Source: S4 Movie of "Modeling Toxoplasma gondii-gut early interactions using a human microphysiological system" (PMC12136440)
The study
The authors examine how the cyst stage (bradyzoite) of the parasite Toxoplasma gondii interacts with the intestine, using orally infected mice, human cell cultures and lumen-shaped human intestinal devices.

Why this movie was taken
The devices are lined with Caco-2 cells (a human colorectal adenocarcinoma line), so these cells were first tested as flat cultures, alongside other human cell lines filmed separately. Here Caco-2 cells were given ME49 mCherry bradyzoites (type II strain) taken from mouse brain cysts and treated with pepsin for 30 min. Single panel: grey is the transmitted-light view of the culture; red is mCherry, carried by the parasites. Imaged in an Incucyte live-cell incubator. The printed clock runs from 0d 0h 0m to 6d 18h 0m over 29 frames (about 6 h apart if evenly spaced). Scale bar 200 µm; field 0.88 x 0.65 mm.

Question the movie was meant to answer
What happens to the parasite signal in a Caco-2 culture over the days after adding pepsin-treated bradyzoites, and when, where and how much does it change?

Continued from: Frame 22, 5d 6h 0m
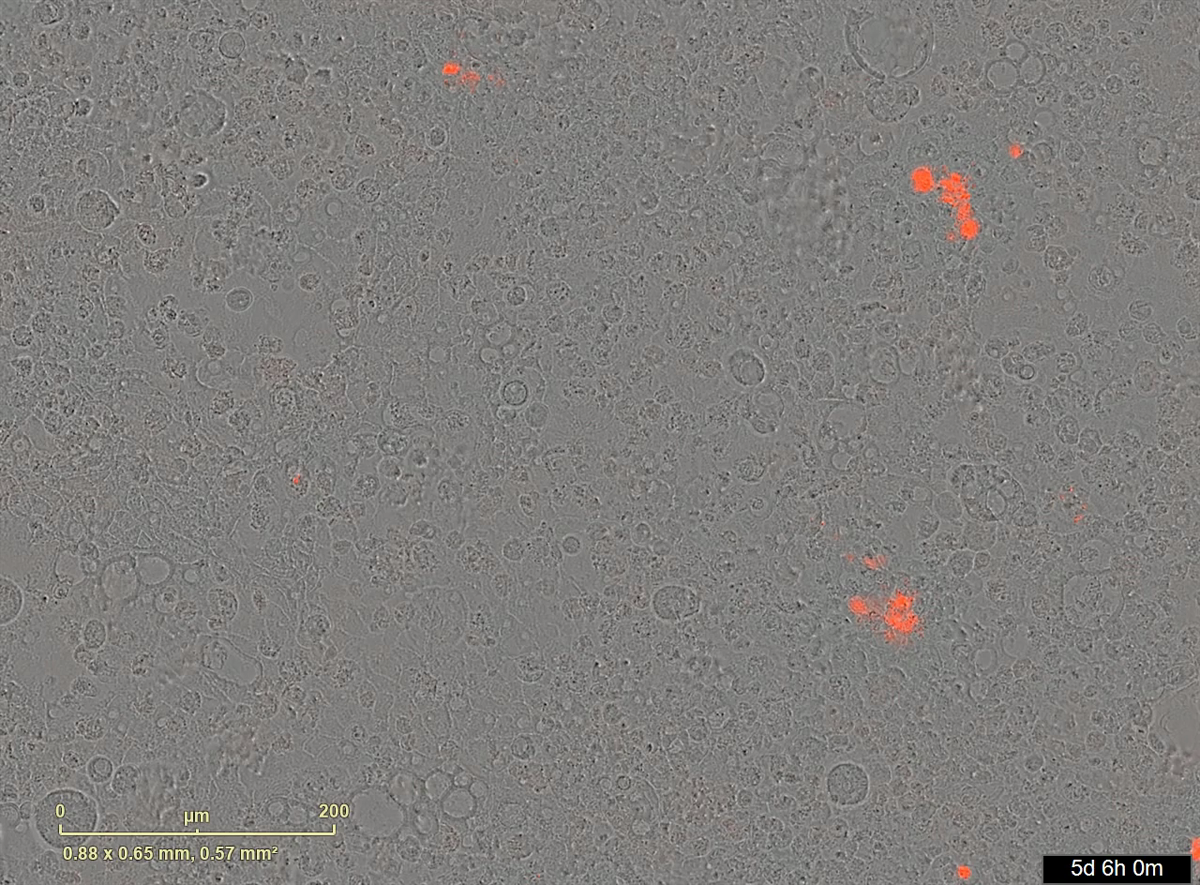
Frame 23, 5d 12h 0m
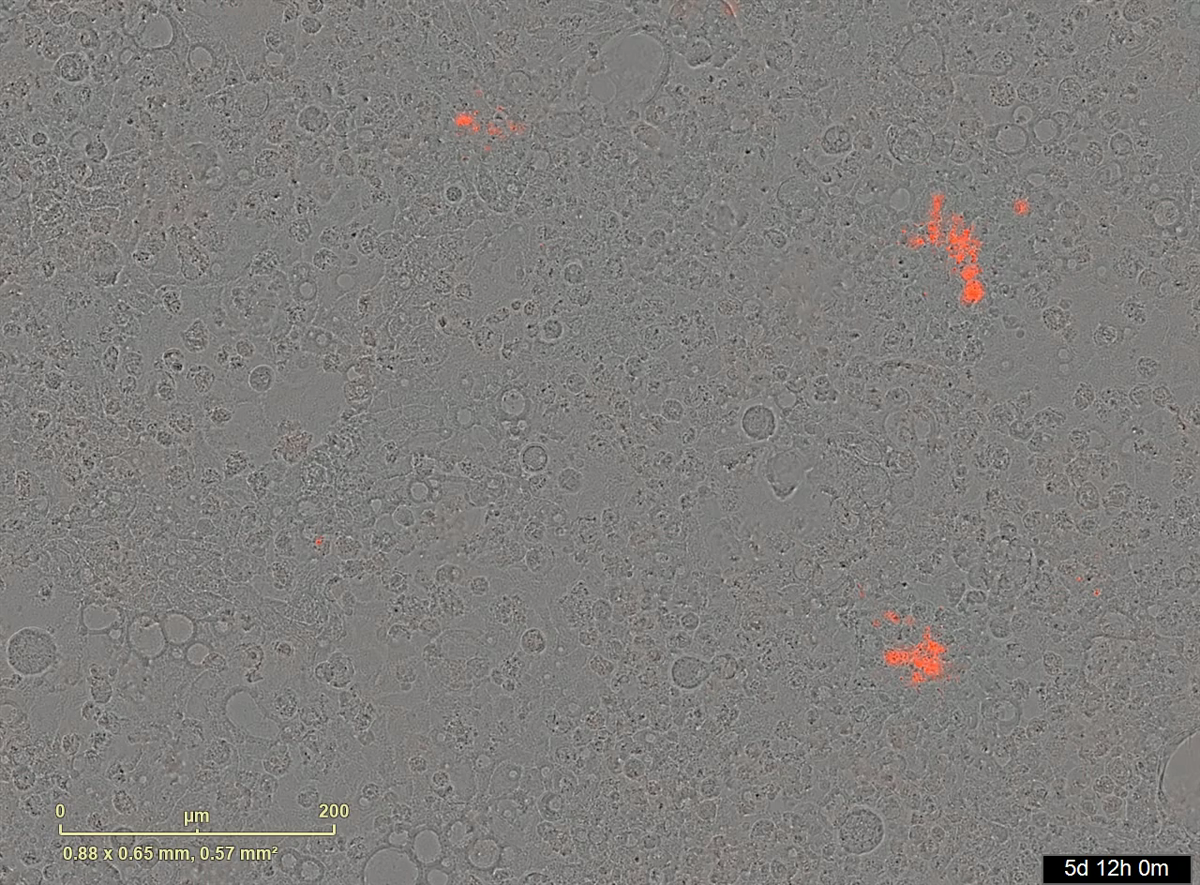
At least one packed vacuole has probably broken open, so the right-hand family is now spreading as well as growing. Allowing for a field shift of roughly 45 µm, the dense 15 µm body seen at 5d 6h is replaced by a ragged streak of granules about 35 µm long, with loose points beside it. Parasites leaving and moving into adjacent cells explain this best, though a collapsing or moving host cell could contribute. The middle clump loosens too, while the one at the far end rounds into a bright, dense body, so neighbouring vacuoles are not synchronised.

The upper focus goes the same way, with a smaller main clump and scattered points over about 45 µm. The lower family mainly rearranges. The points around the granular cell dwindle to about two, which weakens my suggestion of recent invasion there.

The large Caco-2 compartment near the right-hand family is no longer distinct, probably drained. The host sheet still shows no cleared zone around the parasites.

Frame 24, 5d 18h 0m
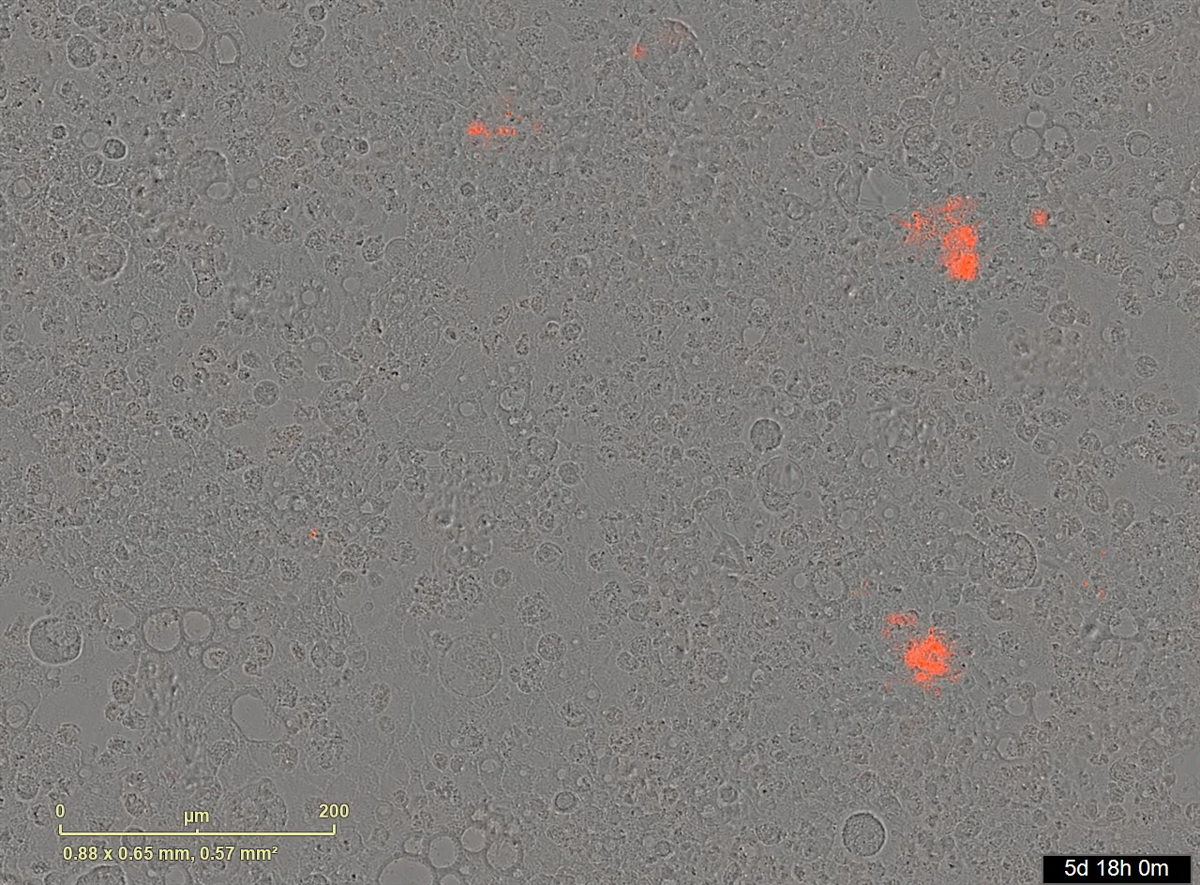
The parasites released into the right-hand family are dispersing while their neighbours keep multiplying. The ragged streak from 5d 12h breaks into loose granules over roughly 45 µm, and the two remaining bodies fill into dense, nearly touching blocks, each about 20–25 µm across. That supports egress followed by local reinvasion, though individual exits and entries are still unseen. The lower family consolidates into a brighter mass about 35 µm wide with a spiky fringe, probably from renewed division in cells infected earlier, although infected cells drawing together would also compact it.

The upper focus gains nothing: its main clump shrinks, so its released daughters are not yet producing large new vacuoles. The mCherry that already touched the top edge of the field at 5d 12h comes further into view as a speck and a faint arc on a rounded structure about 50 µm across. It is therefore probably an infected cell or dome that has shifted, not a fresh infection.

The Caco-2 cells keep remodelling: a granular body about 40 µm wide appears above the lower family, without mCherry. Still no cleared zone surrounds the foci.

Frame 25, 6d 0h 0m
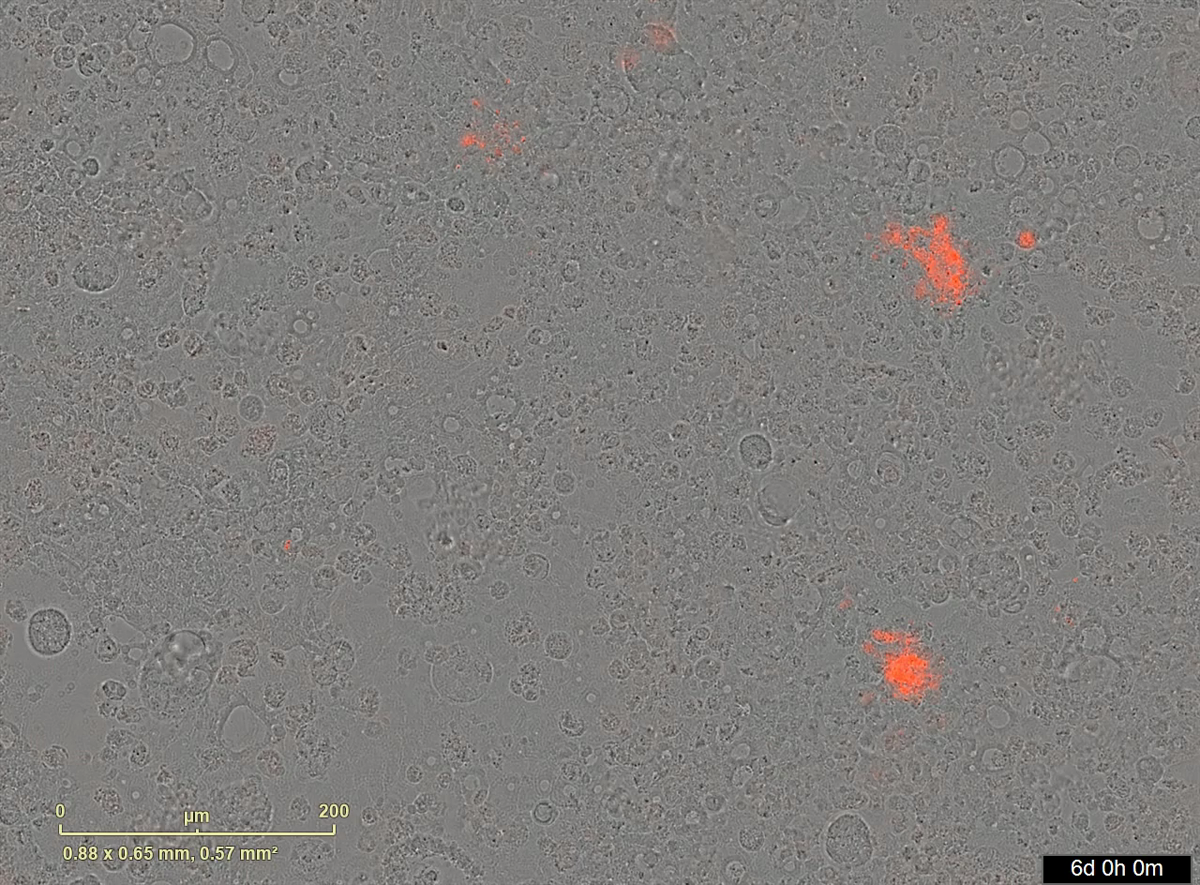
The dense vacuoles in the right-hand family have probably begun to open, so parasites there are spreading again. Its two packed blocks from 5d 18h lose their solid outlines and join the earlier loose granules in a ragged, granular band roughly 75 µm long. Egress into adjacent cells fits best, though distortion of the infected cells could contribute. The nearby satellite stays compact at about 12 µm, so timing still differs between infections.

The lower family keeps filling: its main mass rounds up to about 35 µm with a radiating fringe, and the clump beside it brightens. Faint, hazy mCherry patches appear just below, perhaps parasites in cells at another height. The upper focus scatters further without regaining a dense clump. The signal near the top edge becomes two clearer patches, which favours infected cells there over chance debris.

The Caco-2 body above the lower family loses its smooth outline and turns lobed, probably collapsing or fragmenting, without mCherry. No cleared zone surrounds the foci.

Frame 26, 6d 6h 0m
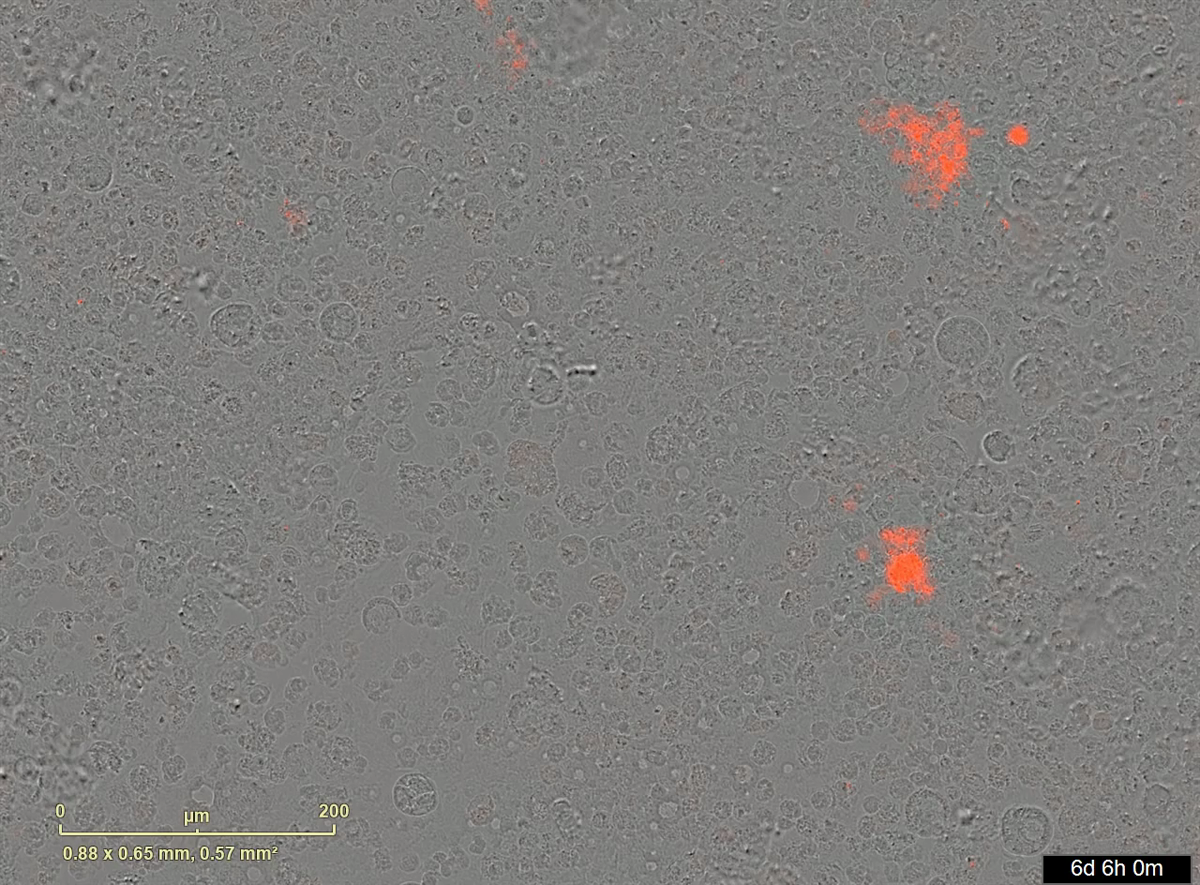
The parasites in the right-hand family keep spreading into surrounding cells while probably still multiplying, since their mCherry rises by about a third. After allowing for a field shift of about 75 µm, the ragged band becomes a broader, granular fan roughly 85 by 75 µm, with the fine outlying points expected if released parasites are entering neighbours. The nearby satellite stays compact but grows from about 12 to 16 µm, as if its vacuole were still filling.

The lower family consolidates: its main mass becomes denser and blockier, and the clump beside it broadens. The hazy patches below mostly fade, which weakens the idea of established infection there. The upper focus remains as sparse groups of points beside a raised, out-of-focus part of the cell layer; one clump is cut by the field edge, so its real loss cannot be judged. A faint cluster about 15 µm across appears on a granular cell far to the left of both large families, perhaps a recent infection or a displaced infected cell.

The Caco-2 cells round up across the middle of the field: many now stand as separate granular bodies with smooth gaps between them, although softer focus may exaggerate this. No cleared zone surrounds the parasites.

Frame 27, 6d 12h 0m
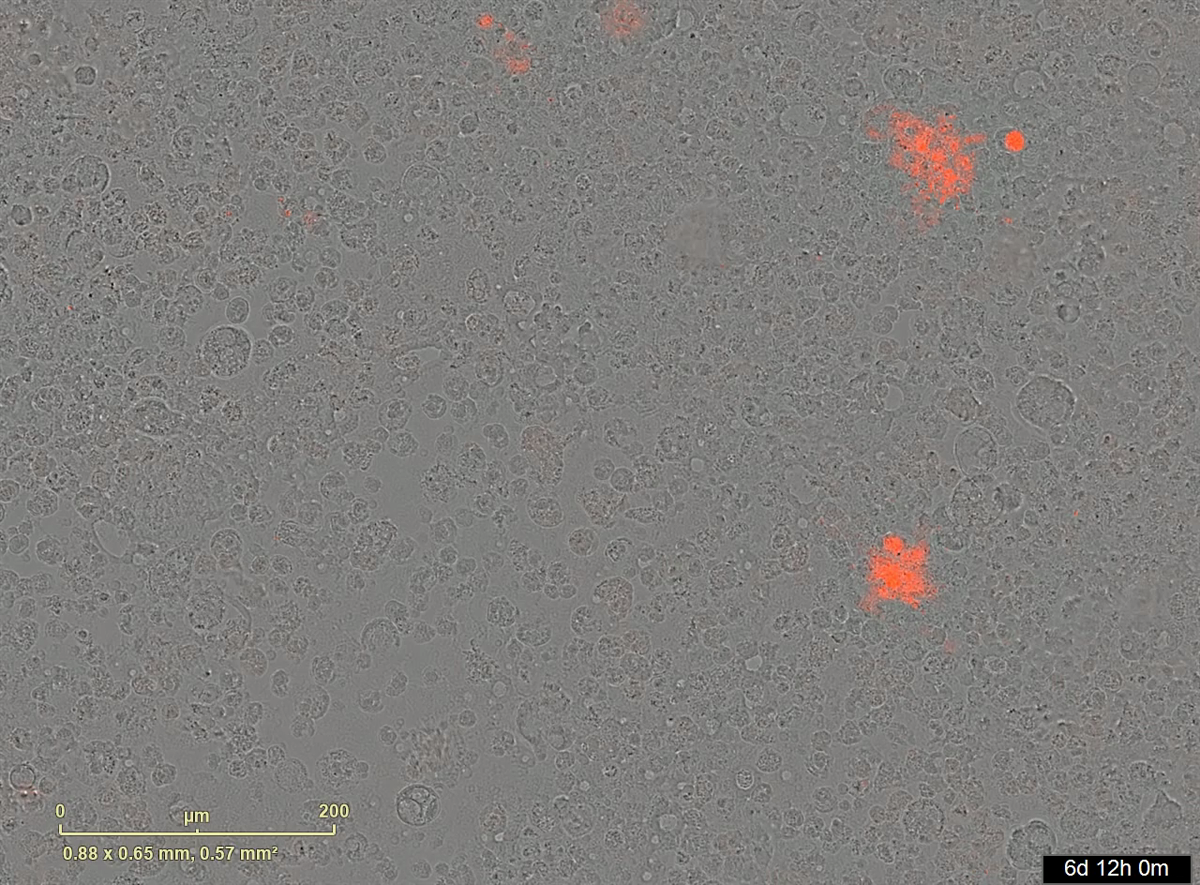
The parasites are redistributing within both large families, without a clear jump in overall load. The lower family changes most: its blocky main mass and the separate clump beside it become a single ragged, radiating body about 55–60 µm across, with one rounded lobe still compact. Its mCherry rises by nearly a fifth, so division probably continues there. This fits a vacuole opening and its daughters entering adjacent cells, though infected cells drawing together could also join the clumps.

The right-hand fan does not widen but becomes more coarsely granular. Scattered parasites may be forming new small vacuoles there, while the nearby satellite holds at about 16 µm, so its filling has paused or is too slow to see.

The upper focus comes more fully into view as a compact clump about 10 µm across beside a loose group of points, so part of it is still concentrated. A separate hazy patch about 100 µm away is perhaps an infected cell lying at another height. The faint cluster far to the left separates into a few points on or beside rounded cells, so its signal persists but growth is not shown.

Rounded Caco-2 bodies keep rearranging, with smooth gaps between them far from the parasites, so host stress still looks largely independent of lysis.

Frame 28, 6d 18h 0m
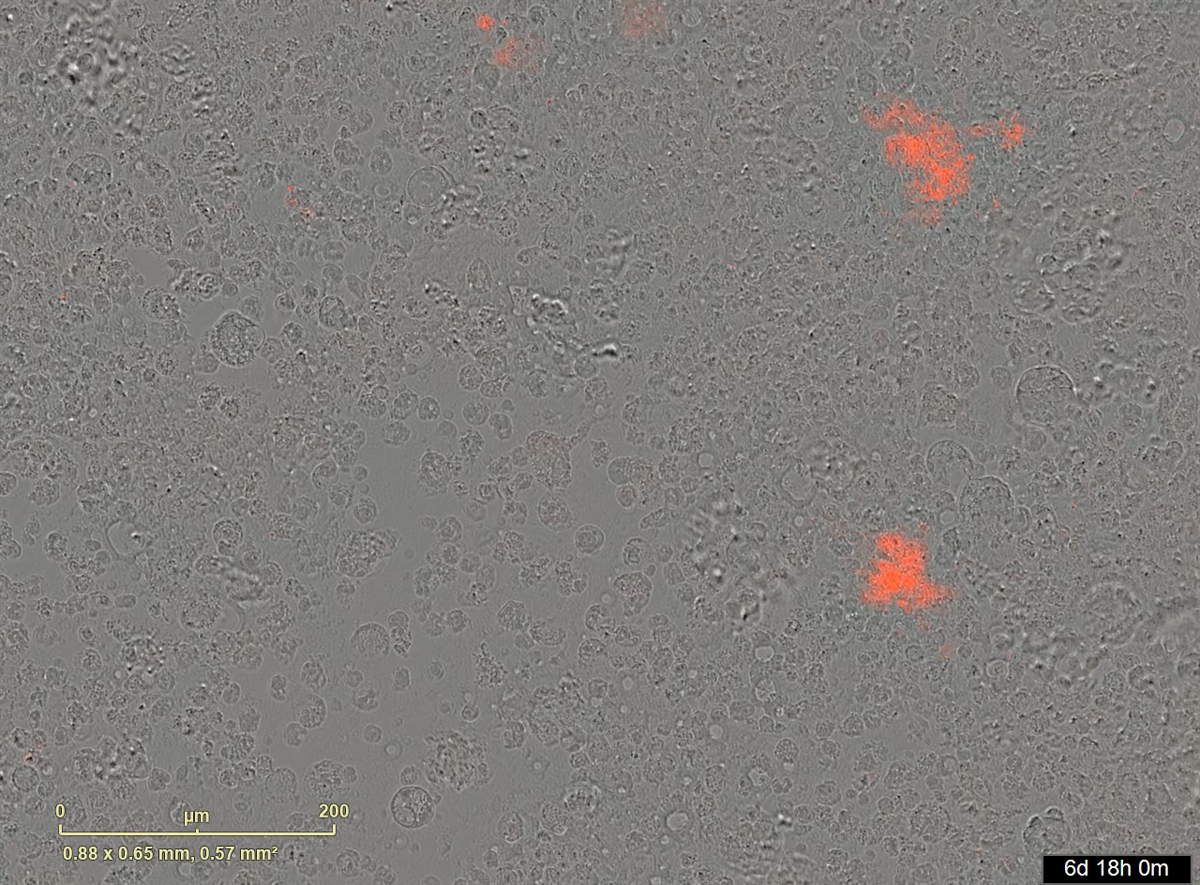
The satellite vacuole beside the right-hand family has probably burst, the clearest sign of egress so far. Its dense, round 16 µm body is replaced by a ragged spray of points about 25 µm across, with a wispy trail toward the main fan. Its plateau at 6d 12h now looks more like a full vacuole nearing release than a pause in growth, though host-cell collapse could also open it.

The right-hand fan mainly redistributes, turning streakier at nearly the same extent. The lower body frays at its compact lobe, widens slightly and gains about a tenth in mCherry, as expected if parasites are leaving vacuoles for nearby cells while some still divide. The upper focus keeps one compact clump beside its loose points but remains small. Parasite gain thus stays confined to a few foci, nearly all of it in families that grew from specks already in place during the first days.

The Caco-2 layer is coming apart: smooth gaps widen far from the foci, the largest continuous one roughly doubling in area, and blurred clumps without mCherry are probably cells lifting off. Culture stress explains this better than parasite lysis.

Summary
*Toxoplasma* expands here by repeated local cycles: parasites multiply inside a host cell, probably burst out, and settle in nearby cells. At 0d the Caco-2 sheet is confluent, with clear, probably fluid-filled compartments and a single mCherry speck. During the first day parasites are sparse, faint specks, a few of which stay in place. Two of these persistent specks slowly gain signal during the second day and are small clusters by 3d, a start that suits invasion and conversion from bradyzoite to tachyzoite, although mCherry cannot show stage. By 4d–4d 18h they are families of neighbouring clumps, and by 5d 6h they are dense and bright, as expected of packed vacuoles. At 4d one infected rounded cell has lost its outline, leaving scattered points; from 5d 12h compact bodies give way to ragged granular patches, and at 6d 18h the satellite vacuole becomes a spray, which suits egress and local spread. The Caco-2 layer meanwhile remodels its compartments, accumulates rounded bodies and opens wide gaps by 6d 18h, mostly far from parasites.

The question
Parasite signal rises, but late and locally. The total is minimal until about 2d 12h, although two founders already grow between 1d and 2d. From 3d to 5d 6h the mCherry-covered area doubles about every 15 h, with the largest single gain, a doubling, between 5d and 5d 6h; afterwards doubling slows to about 30 h. In the last 12 h the right-hand family mainly redistributes while the lower one still gains about 30%. These two families hold about 95% of the final signal, each growing from a speck to roughly 60–90 µm across, yet together they cover only about 1% of the field. In the companion films, parasites given the same treatment cover about 28% of the field in fibroblasts and 22% in HIEC-6 cells by 6d 18h, so spread looks weaker in this Caco-2 field; display settings and starting numbers may differ. Frames 0d, 2d, 3d, 5d 6h and 6d 18h show the course. The movie answers when and where clearly, but how much only partly: field shifts, focus and bright-signal clipping prevent exact measurement, and invasion, stage and parasite number are not resolved.

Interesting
1. Parasites had unequal success. Two founders expanded, the upper focus stopped gaining after about 4d 6h and scattered, keeping only a small compact clump, and one speck stayed a single point from about 1d 18h to 2d 18h while its neighbours grew. Stalled parasites may be dead, unconverted or in resistant cells. The difference is fairly certain, its cause unknown. SAG1/BAG1 stage staining, with viability and inside/outside labelling, would test it.

2. Growth slowed after 5d 6h while neighbouring vacuoles opened at different times: one dense body broke up by 5d 12h, the next filled until 5d 18h and the satellite until 6d 12h. Egress may follow each vacuole's own age or load. The slowing may come from a failing host sheet, but parasites grown from ME49 bradyzoites also slow spontaneously about a week after infection in other host cells (PMC10653814), and growth also slows in both companion films. I am moderately confident of the timing, not the cause. Confocal imaging every few minutes with a vacuole-membrane marker, and moving late parasites onto fresh Caco-2 cells, would test this.

3. The Caco-2 sheet deteriorated mainly away from the parasites, suggesting overgrowth or culture stress, although soluble effects of infection or the inoculum remain possible. The separation is clear, the cause uncertain. Uninfected and mock-inoculum controls with a death dye and barrier-resistance measurements would distinguish these.

